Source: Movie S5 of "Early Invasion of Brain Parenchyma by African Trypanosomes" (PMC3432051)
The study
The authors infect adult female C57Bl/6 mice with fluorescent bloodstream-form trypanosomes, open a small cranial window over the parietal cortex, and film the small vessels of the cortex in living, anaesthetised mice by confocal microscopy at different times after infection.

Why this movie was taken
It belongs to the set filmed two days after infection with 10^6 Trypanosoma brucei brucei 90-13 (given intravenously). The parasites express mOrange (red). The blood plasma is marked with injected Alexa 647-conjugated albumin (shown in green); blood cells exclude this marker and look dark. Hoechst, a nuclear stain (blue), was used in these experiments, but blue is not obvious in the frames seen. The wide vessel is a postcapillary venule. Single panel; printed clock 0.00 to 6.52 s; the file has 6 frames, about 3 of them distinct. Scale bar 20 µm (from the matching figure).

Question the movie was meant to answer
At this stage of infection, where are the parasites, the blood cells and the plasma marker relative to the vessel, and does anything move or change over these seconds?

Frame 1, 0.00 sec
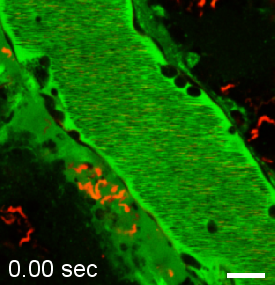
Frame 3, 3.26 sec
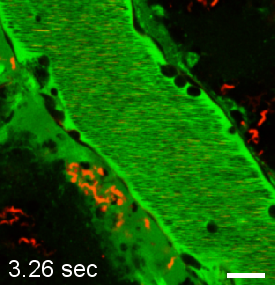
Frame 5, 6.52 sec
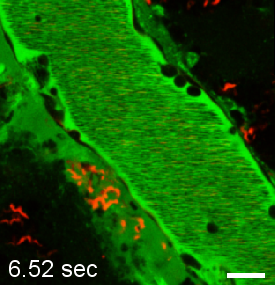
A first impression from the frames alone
The thin dark wall line is lost where dark cells gather and bright albumin strands run outward. Seen: along most of the cuff side the endothelium forms a continuous thin dark line. At the largest dark-cell group, and again at the lower end of this wall, the line becomes hard to follow, and mottled or stranded albumin joins the lumen visually to the outside. Both places look the same in all frames. Known: venules are preferred sites of leukocyte adhesion and plasma leak in inflammation. Inference: these may be local leak or crossing portals, or mouths of small tributaries. Either would make the cuff the product of a few sites rather than of uniform seepage. The parasite cluster lies between the two sites rather than at either one.

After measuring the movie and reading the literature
Faint vessel wall alone is no leak sign
In one inflamed, trypanosome-infected mouse brain venule, the thin dark wall line blurs beside one clump of stuck blood cells, but it also blurs along much wall without cells, so the blurring alone does not show leak openings, although that one clump remains unexplained.

Two days after infection this cortical venule has blood cells stuck to its wall and leaked albumin in a cuff along one side, with a trypanosome cluster inside. The first reader saw the wall line vanish at two groups of dark cells and proposed leak portals or tributary mouths.

The decisive tests cannot be run: there is no z-stack, endothelial label or timed second tracer. The movie has three distinct, steady images. Everything below concerns one wall of one venule.

One of the two sites holds. At the upper site a stationary mottled group sits on the wall with a patch nearly as bright as plasma just outside, and Fig. 5B shows the same group, patch and gap at another moment. At the lower site the dark cell closes the wall, and the strands stay on the lumen side of a second dark band; a small tributary is plausible.

Line loss is not particular to cells. By the brightest lumen-to-cuff path, the wall is lost at 8 of 120 cell-bearing positions and 65 of 190 cell-free ones, and this survives shifting the trace and detecting cells automatically. But a cell on the lumen side blocks the path, so part of that contrast is built in. Looking only at the outer strip, the upper group is open at 25 of 33 positions, more than cell-free wall (75 of 190), while the three other dark-cell stretches are open at 0 of 37, 0 of 30 and 2 of 20. The upper group is therefore unusual, although the wall's true course there had to be interpolated.

An intact thin endothelium between two bright fluids would also nearly vanish: modelled ratios are 0.94-0.99 at 0.5 µm blur, and edges here measure mostly about 0.6 µm, an upper bound. That suffices for the cell-free stretches, and may explain the upper one. This is inference; no endothelium is labelled. The patch could be a tracer-rich cell: S1 has bright extravascular bodies where the paper saw no leak. A second bright stretch in this movie borders a clear wall line. In S4 the wall stays visible behind its one arrested leukocyte, by eye.

Focal leak with leukocytes is known in muscle venules; the same laboratory described brain venule leak in malaria as widespread and rather uniform without endothelial disruption. The paper reports leak and stuck cells, and leaves the route open. What remains is one unexplained site, not evidence that the cuff comes from a few portals.

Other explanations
1. Local leak or crossing portal at the upper group (about 12%). For: 25 of 33 outer-strip positions open, patch near plasma brightness, mild outward fall-off, gaps in 3 of 3 images and in Fig. 5B. Against: no change over 6.5 s, 65 of 190 cell-free positions equally lost, 3 of 4 cell stretches closed, bright stretch beside a clear line elsewhere. Transport untested.
2. Plugged or oblique tributary mouth (about 15% upper; perhaps 40% lower, a judgement). For: plasma recess, stationary mottled cells; lower strands on the lumen side. Against: low temporal SD outside, no second vessel wall traced; three images test flow weakly.
3. Albumin-rich or autofluorescent perivascular cell as the bright patch (perhaps 40%; compatible with the optical account). For: S1 shows 21 static bright objects, the largest 12 at 1.8-2.6 times lumen, at a stage without reported leak; similar pale bodies in Figs 6 and 7. Against: no cell marker; patch not clearly cell-shaped; some S1 objects also carry blue signal, unlike this patch.
4. Drift, bleaching, repeated frames: excluded as causes.

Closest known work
Nearest opened: PMC5976979: inflamed muscle venules leak at local, repeating sites with neutrophils gathered there. Same: focal leak with leukocytes as an idea. Differs: muscle, chemical stimulus, leak followed in time.
PMC3486917 (opened): brain venules in cerebral malaria; leak called widespread and rather uniform, and PECAM-1 labelling gave no evidence of endothelial disruption. Differs: Plasmodium.
PMC4256476 (opened): arrested leukocytes, Evans blue outside brain venules, labelled perivascular macrophages. Differs: malaria.
PMC4737874, PMC9672103 and PMC4767601: abstracts only; leak control during diapedesis, exit hotspots, vessel permeability in T. brucei infection.
Left as new: only an unproven single-site coincidence of cell group, line loss and bright patch.

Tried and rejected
Dark-line contrast was unreliable under the mottled group, since the minimum fell on the cells; replaced by the brightest-path test. That test recovers synthetic holes of 3 px or more (ratio 1.01; 2 px 0.85, 1 px 0.64), so smaller holes are missed. It is biased by lumen-side cells, hence the outer-strip version, which weakened my first conclusion for the upper group. Mid-wall runs at s 157-220 shift between images as parasites move, so they are weak evidence. Temporal SD found no flow outside the wall. A cuff gradient could not be judged: 5 or fewer clean pixels at s 180-220. The far wall was not used: inaccurate trace and dark tissue beyond. S4 wall continuity was judged by eye only.

